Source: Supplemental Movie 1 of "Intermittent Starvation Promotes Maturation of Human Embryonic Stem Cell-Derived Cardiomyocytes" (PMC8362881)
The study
The authors differentiate human embryonic stem cells (line H1) into cardiomyocytes (H1-CMs) in a chemically defined medium and purify them in glucose-free medium with lactate. They test whether repeated short starvation in Earle's balanced salt solution (EBSS; 2 h per day from day 15 of differentiation) affects the structure, metabolism and function of the cells.

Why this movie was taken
It is the control of a pair, showing H1-CMs without EBSS; Supplemental Movie 2 shows EBSS-treated H1-CMs. That this file is the control is taken from the file number; no label in the frames says so. It appears to be transmitted-light (phase-contrast-like) imaging of a dense culture, one panel, with no fluorescent marker. The day of filming is not given for the movie; other analyses were done on day 35. No clock is printed and the frame interval is not stated; some frames are repeats. The scale bar reads "100 pixels" (in Chinese), so the size in µm is unknown.

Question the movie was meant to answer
Do the untreated cells contract spontaneously and, if so, how often, how regularly and over how much of the field?

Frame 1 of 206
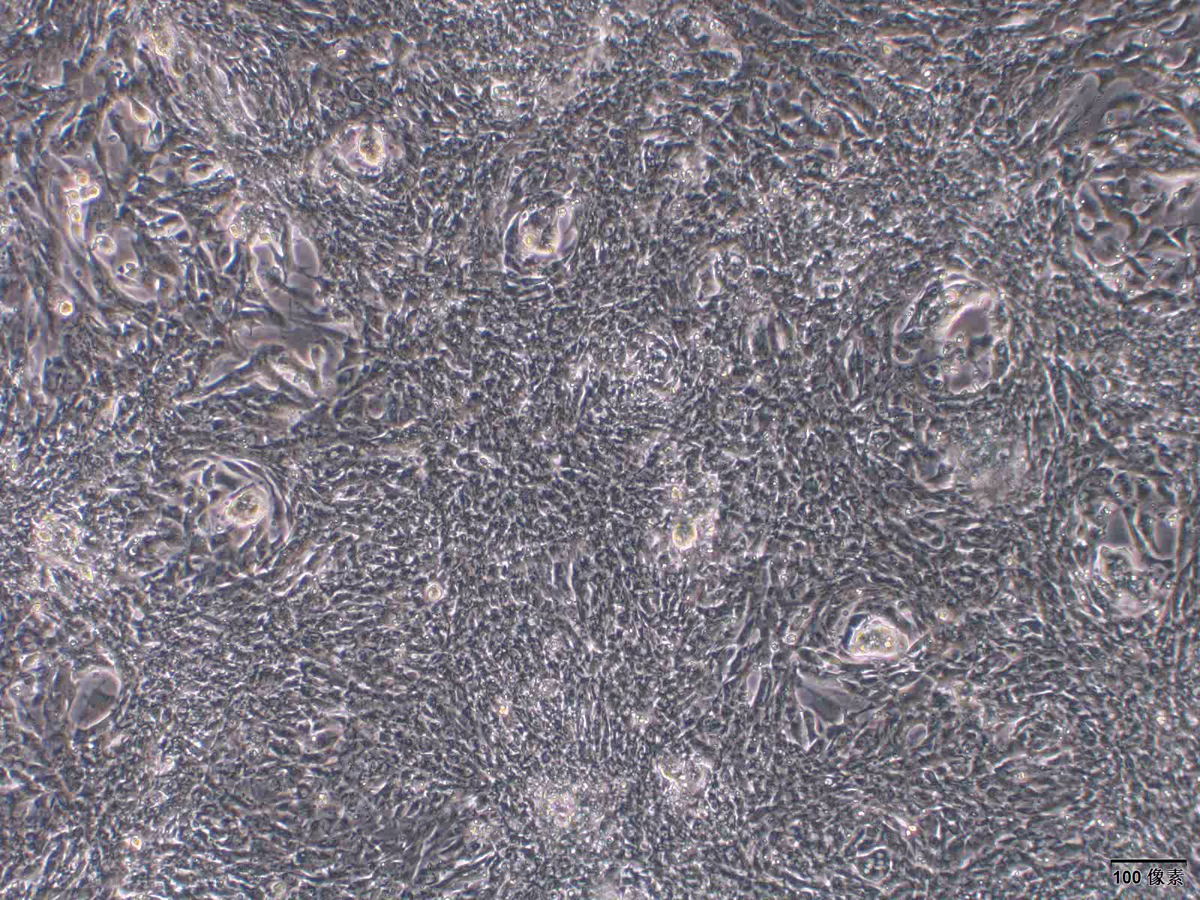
These human embryonic stem cell-derived cardiomyocytes have grown into a dense, nearly continuous sheet in which small, tightly packed, mostly elongated cells run in locally aligned swirls. Broad, flat, thinly spread cells sit in scattered islands and rings, often around rounded, refractile clumps that are probably dead or piled-up cells. The flat cells may be non-myocytes or spread cardiomyocytes; without a marker, shape cannot decide.

In other stem cell-derived cardiomyocytes, immature cells fire on their own, because pacemaker current and calcium leaking from the sarcoplasmic reticulum drive the membrane to threshold. Calcium then enters through L-type channels, triggers more release from the reticulum and lets myosin pull on actin, until pumps and exchangers clear it and the cell relaxes. Gap junctions can pass the impulse on, so a well-coupled sheet shortens nearly together, whereas poor coupling leaves separate beating patches.

The movie, presumably the unstarved control, asks whether this sheet beats without EBSS, how regularly, and how far each contraction spreads. A single frame cannot tell rest from contraction, so this one only sets the reference positions. The close packing would favour coupling, while the flat-cell islands could interrupt it or simply be tugged by neighbours.

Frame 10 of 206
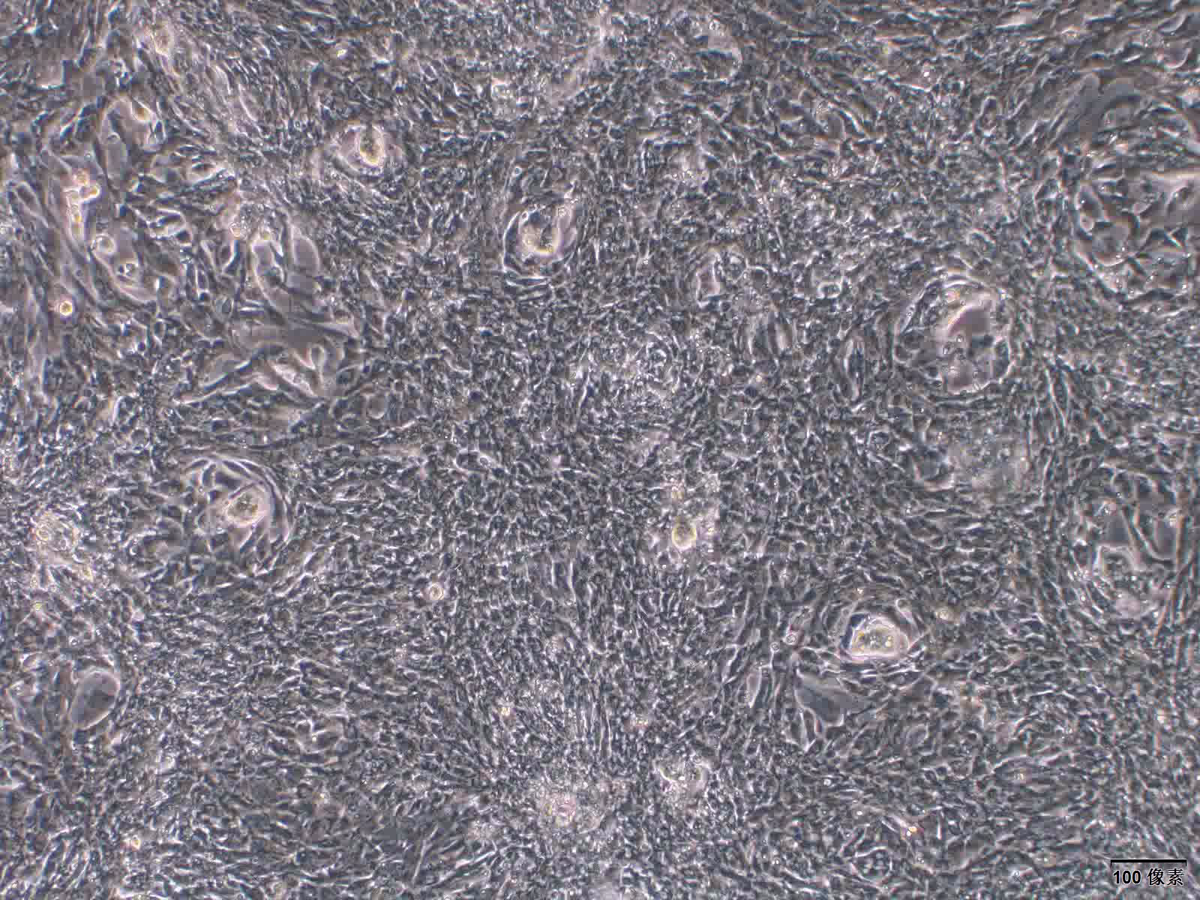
The sheet begins a contraction early in this interval and is fully drawn in by frame 10. After resting through frame 2, the packed cells start to move at about frame 3 and gather, over most of the field, toward several separate foci. The clearest is the larger of the paired granular clumps, toward which the surrounding elongated cells are pulled; another lies in the packed cells beside the large ring of flat cells. Movements that converge on several points at once cannot come from a stage shift.

The shortening is small: most cells move less than a tenth of a cell's width and the fastest about a fifth. Cells at the foci therefore probably shorten as calcium lets myosin pull on actin, while their anchored neighbours are stretched. Many landmark clumps and flat cells barely move, so they are poor gauges of this beat.

The near-simultaneous start far apart in the field suggests good electrical coupling, though nothing here reports voltage. Compression updates positions in steps, so timings are good to a few frames.

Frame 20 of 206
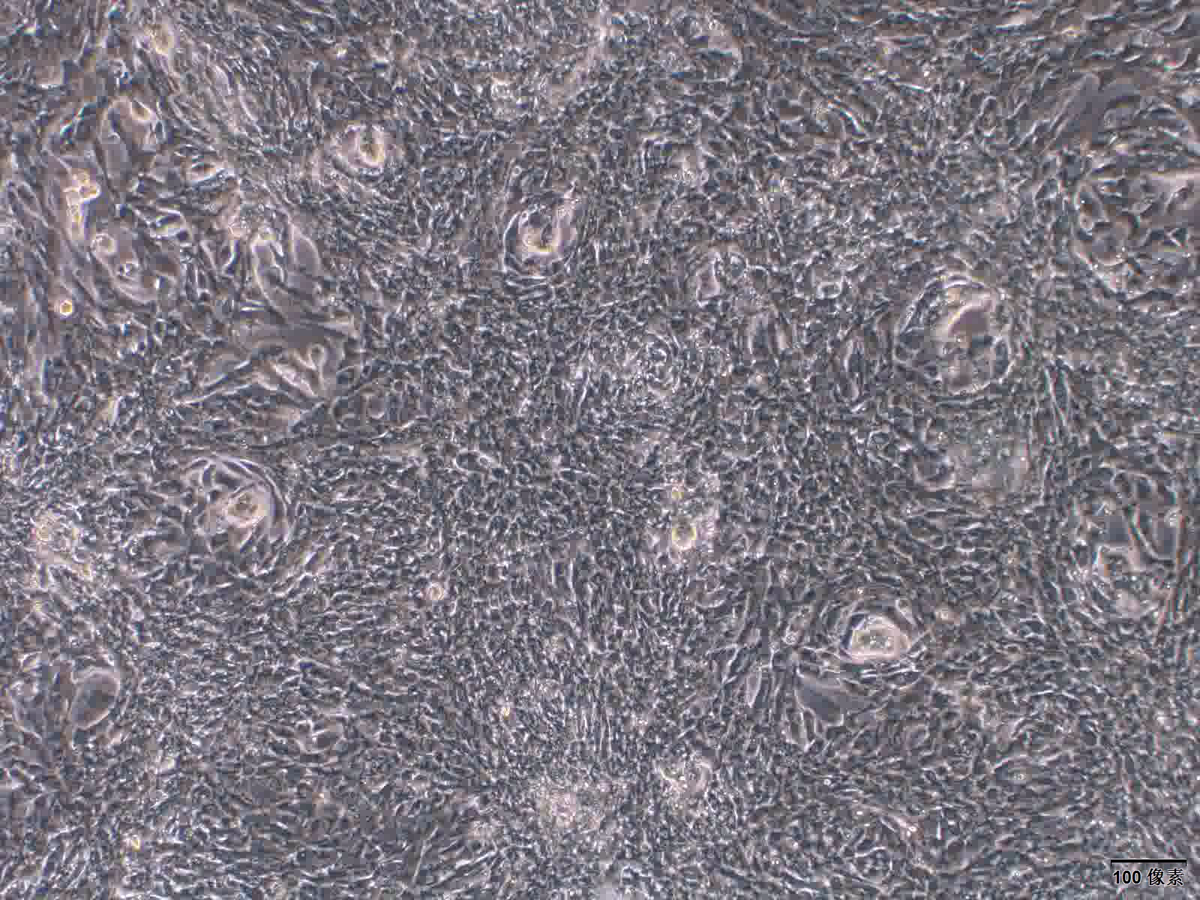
The sheet holds its contraction through almost the whole interval. The packed cells stay gathered toward the granular clump and the other foci from frame 10 to frame 19, with almost no further movement, and by frame 20 they have only just begun to ease. The apparent stillness here is therefore sustained shortening and not rest.

A held plateau implies that enough calcium stays bound to the thin filaments to keep cross-bridges cycling against the elastic pull of the dish and of stretched neighbours. A long action potential and slow calcium removal would both produce this. Other work finds smaller and slower calcium transients in human pluripotent stem cell-derived cardiomyocytes than in adult cells, with little of the reticulum's calcium pump [PMC4055054], so slow removal is a reasonable guess. The movie reports only motion and cannot separate the two.

The sheet has not yet recoiled, so neither the length of the beat nor a rate can be given.

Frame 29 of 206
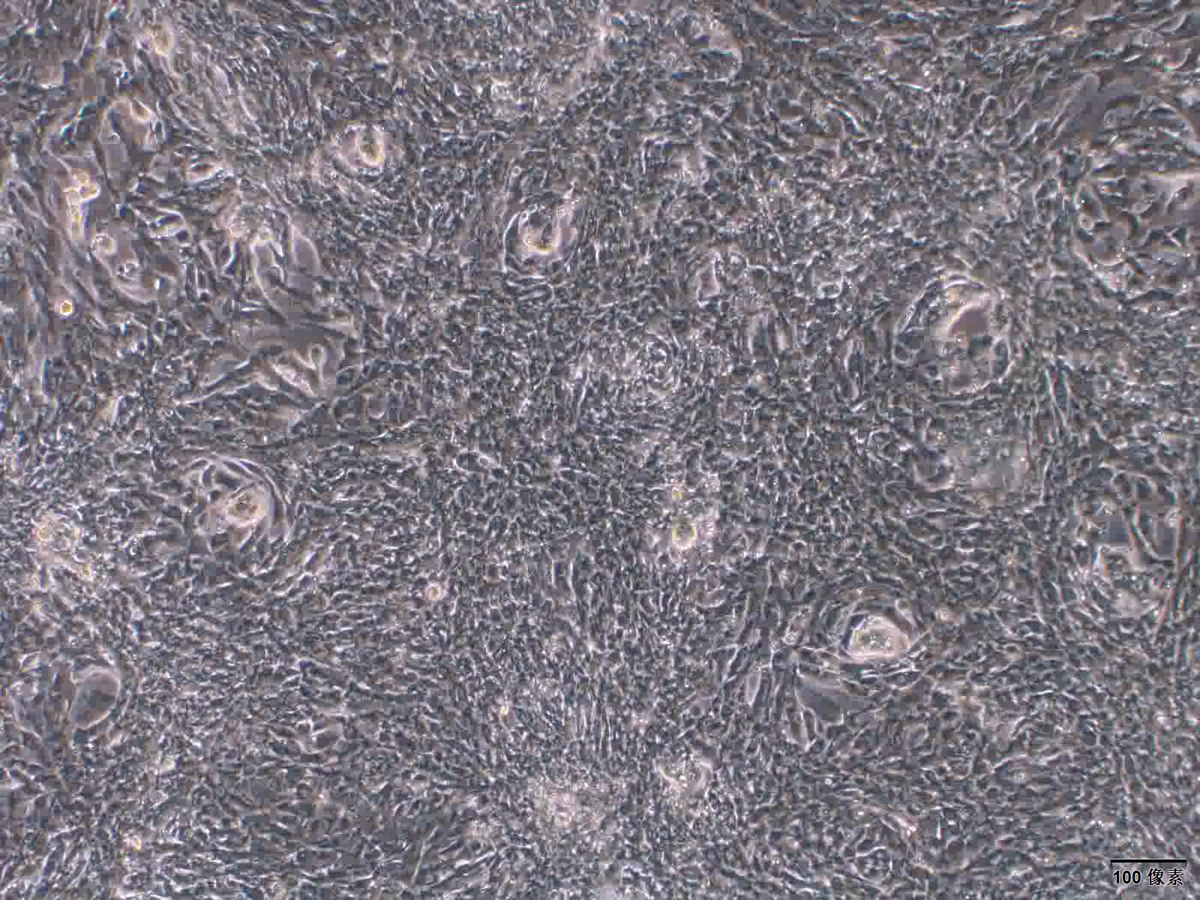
The sheet relaxes. From about frame 23 the packed cells move back out from the foci, they are halfway home at about frame 26 to 27, and by frame 29 about three quarters of the shortening has gone. The cells retrace their paths, so the pull that began near frame 3 now has its matching release: this is a complete beat apart from its last recoil.

Relaxation probably begins as pumps return calcium to the reticulum and exchangers carry it out of the cell. Cross-bridges then detach, and the stretched cells and adhesions between the foci pull the sheet back. Recoil takes most of ten frames, much like the shortening, and it starts in widely separated parts of the field within a frame or two of each other. That would be expected if the cells share one impulse and therefore end their contraction together.

The sheet spent about 20 frames more than half shortened. Without a known frame interval this cannot be turned into seconds.

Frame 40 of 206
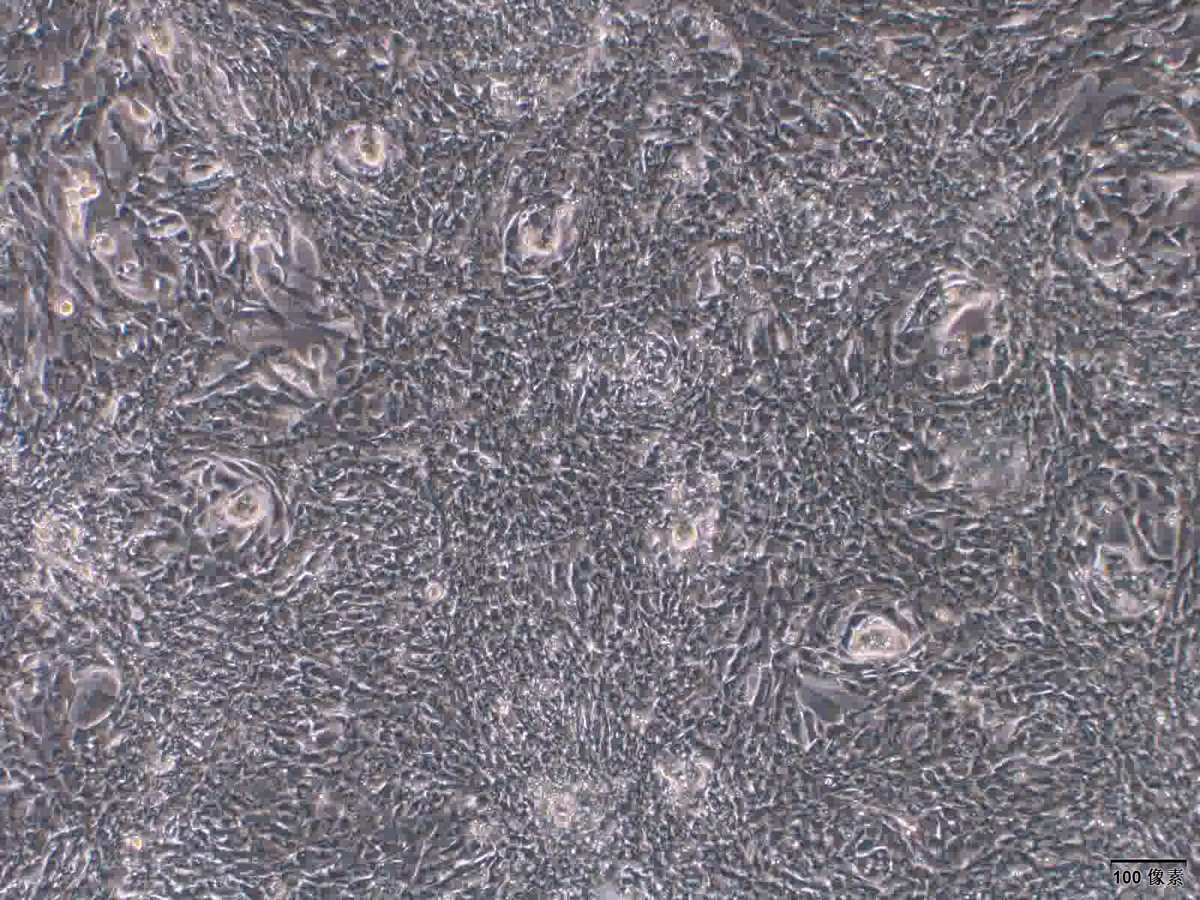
The sheet completes its recoil at about frame 30 and then rests for the remainder of the interval. The packed cells around the granular clump and beside the large ring of flat cells sit back where they were in frame 1 and barely move between frames 31 and 40. The fine texture still differs a little from frame to frame, but with no shared pull, so that is compression and not a second twitch.

This is the pause between beats. Calcium is presumably low, few cross-bridges are attached, and pacemaker current together with calcium leaking from the reticulum is slowly carrying some cells toward threshold; in other stem cell-derived cardiomyocytes these membrane and calcium clocks work together [PMC13466060].

The complete return matters. The first beat left no lasting shortening, so the cells relaxed fully and the dish adhesions held. One beat shows that these cells contract spontaneously and over most of the field, but a second is needed for rhythm.

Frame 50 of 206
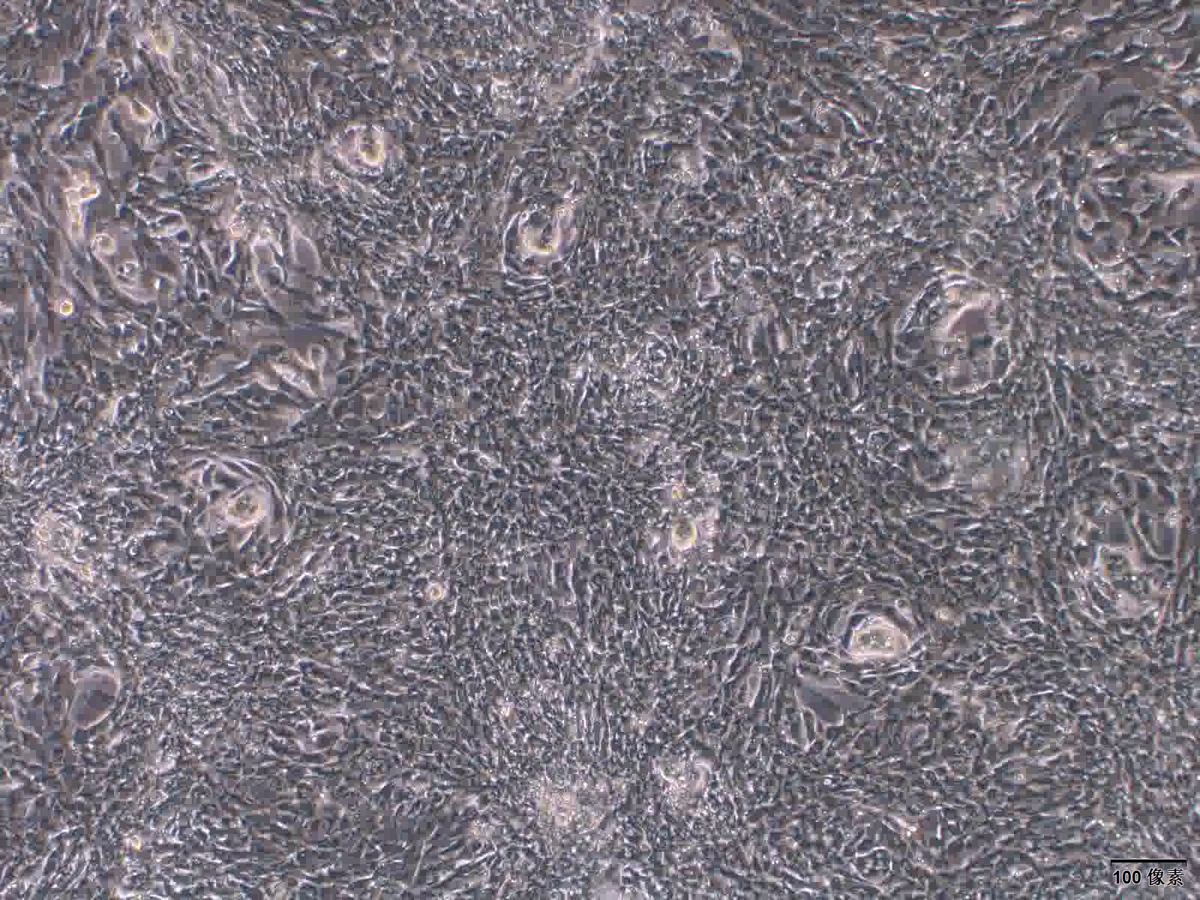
The sheet starts a second contraction at the end of this interval. The packed cells rest until about frame 45, begin to gather at about frame 46, and are most of the way in by frame 50. The elongated cells above the larger granular clump are again drawn toward it, and the packed cells beside the large flat-cell ring again move toward their own focus, so the same places lead the shortening as in the first beat.

Repeating the same pattern suggests that the foci are built into the sheet, perhaps as patches with more or better aligned contractile cells or with softer anchoring. The rounded clump in the middle of the packed cells and the ringed clump nearby move much less, because they lie between competing pulls or are firmly attached.

About 43 frames separate the two onsets, giving a first estimate of the cycle. The pacemaking cells therefore brought the sheet back to threshold after a rest of roughly 15 frames.

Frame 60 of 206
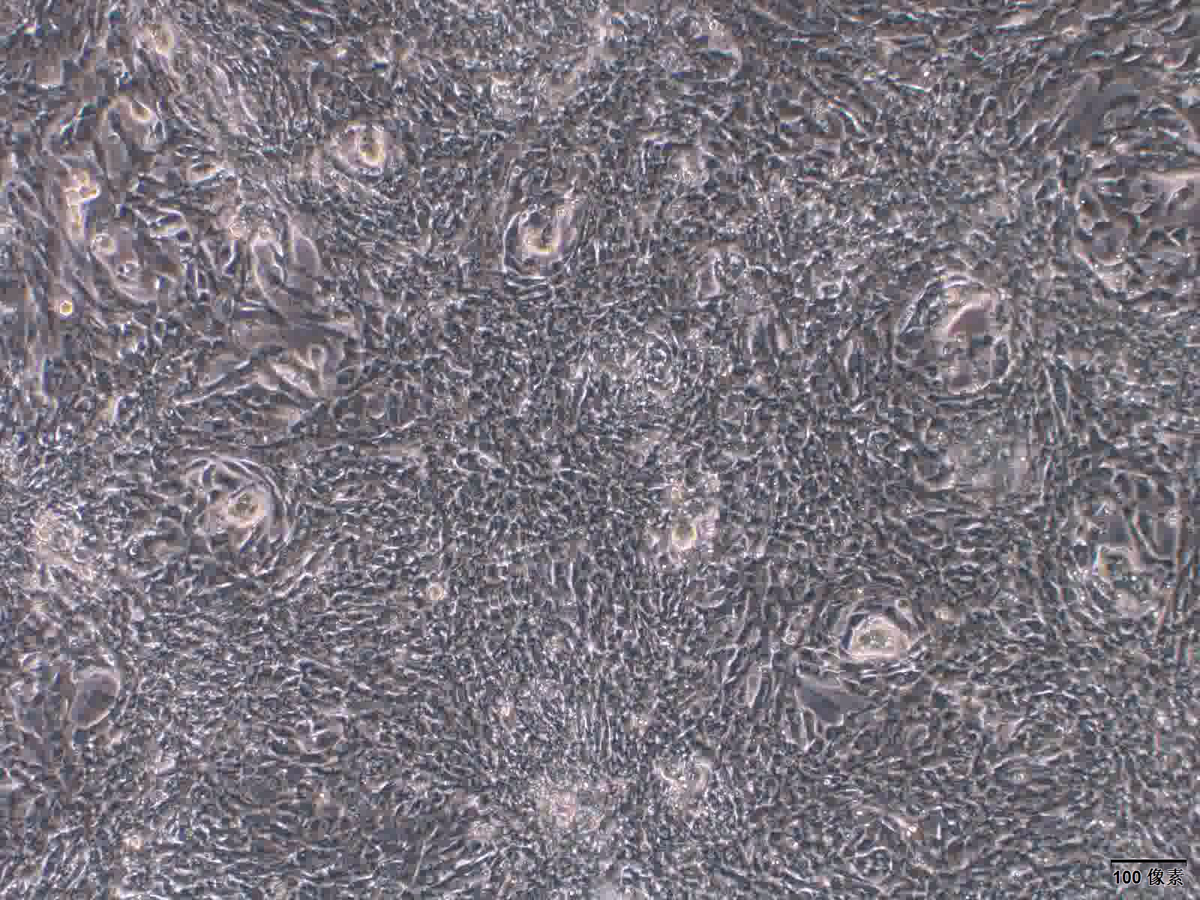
The sheet completes its second contraction and holds it. The packed cells gather a little further until about frame 55 and then stay drawn in through frame 60. The bundle of parallel cells leading to the larger granular clump shows the mechanics best: its cells have been carried toward the clump, so those next to the clump are squeezed together while those at the far end of the bundle, near the central rounded clump, are stretched.

Shortening in one place is thus paid for by stretch in another, since the sheet's outer attachments do not give. This explains why the spacing of distant clumps says little about beating: local strain is a couple of percent, and pulls from different foci partly cancel over long distances.

The degree of shortening matches the first beat. Calcium release and myofilament force were therefore probably similar on both occasions, although only motion is visible.

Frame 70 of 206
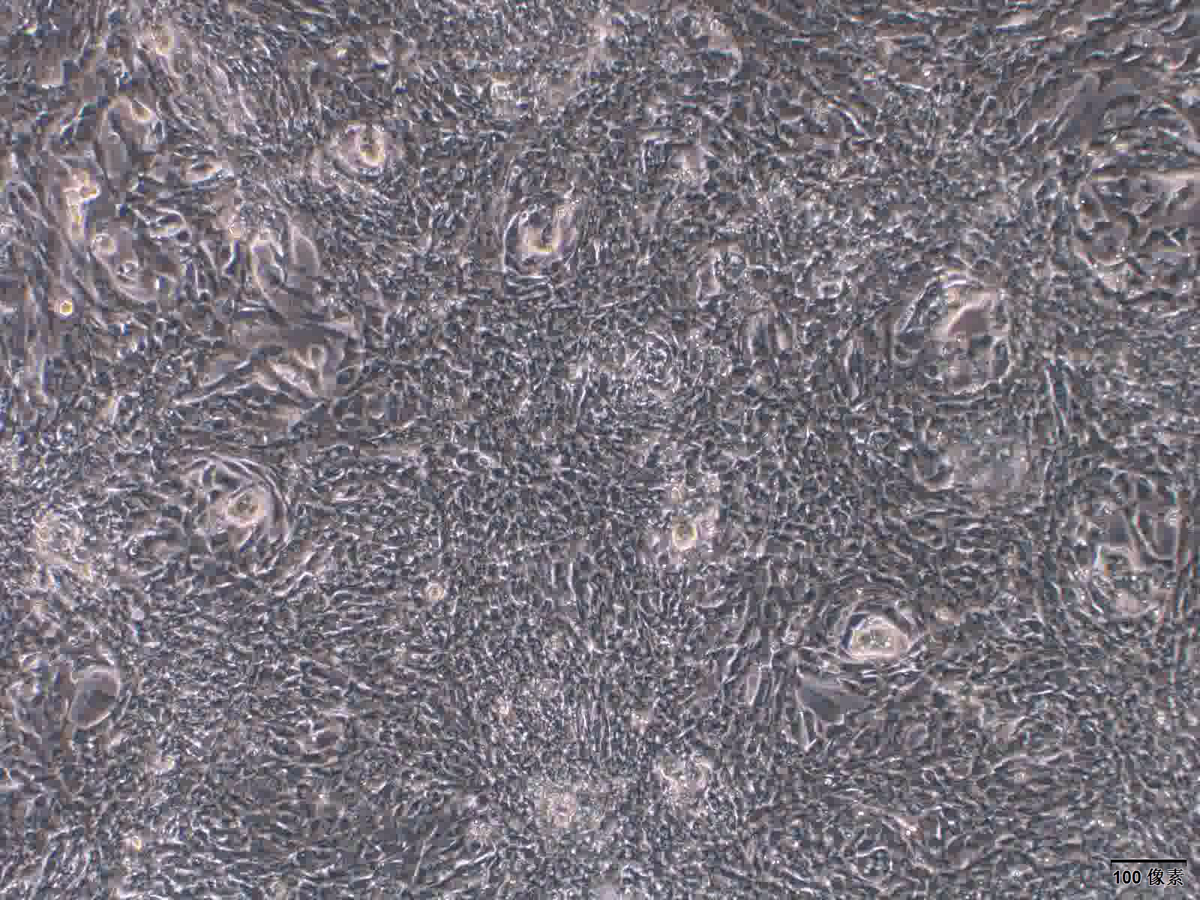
The sheet holds its second contraction to about frame 65, then relaxes and is nearly back at rest by frame 70. The packed cells spread away from the granular clump and from the focus beside the large flat-cell ring, and by frame 70 about nine tenths of the shortening has gone. Here the changed cell outlines at frame 70 do carry biology: they accompany the release of the pull that built up before frame 50, although compression makes the last step look more abrupt than it probably was.

Relaxation again follows about 20 frames after the halfway point of shortening, as in the first beat. Equal durations suggest that calcium removal and the length of the action potential, which together probably set how long cross-bridges stay active, changed little from beat to beat.

Recoil is again shared across the moving field, which fits coupled cells ending one impulse together and not separate patches with their own rhythms.

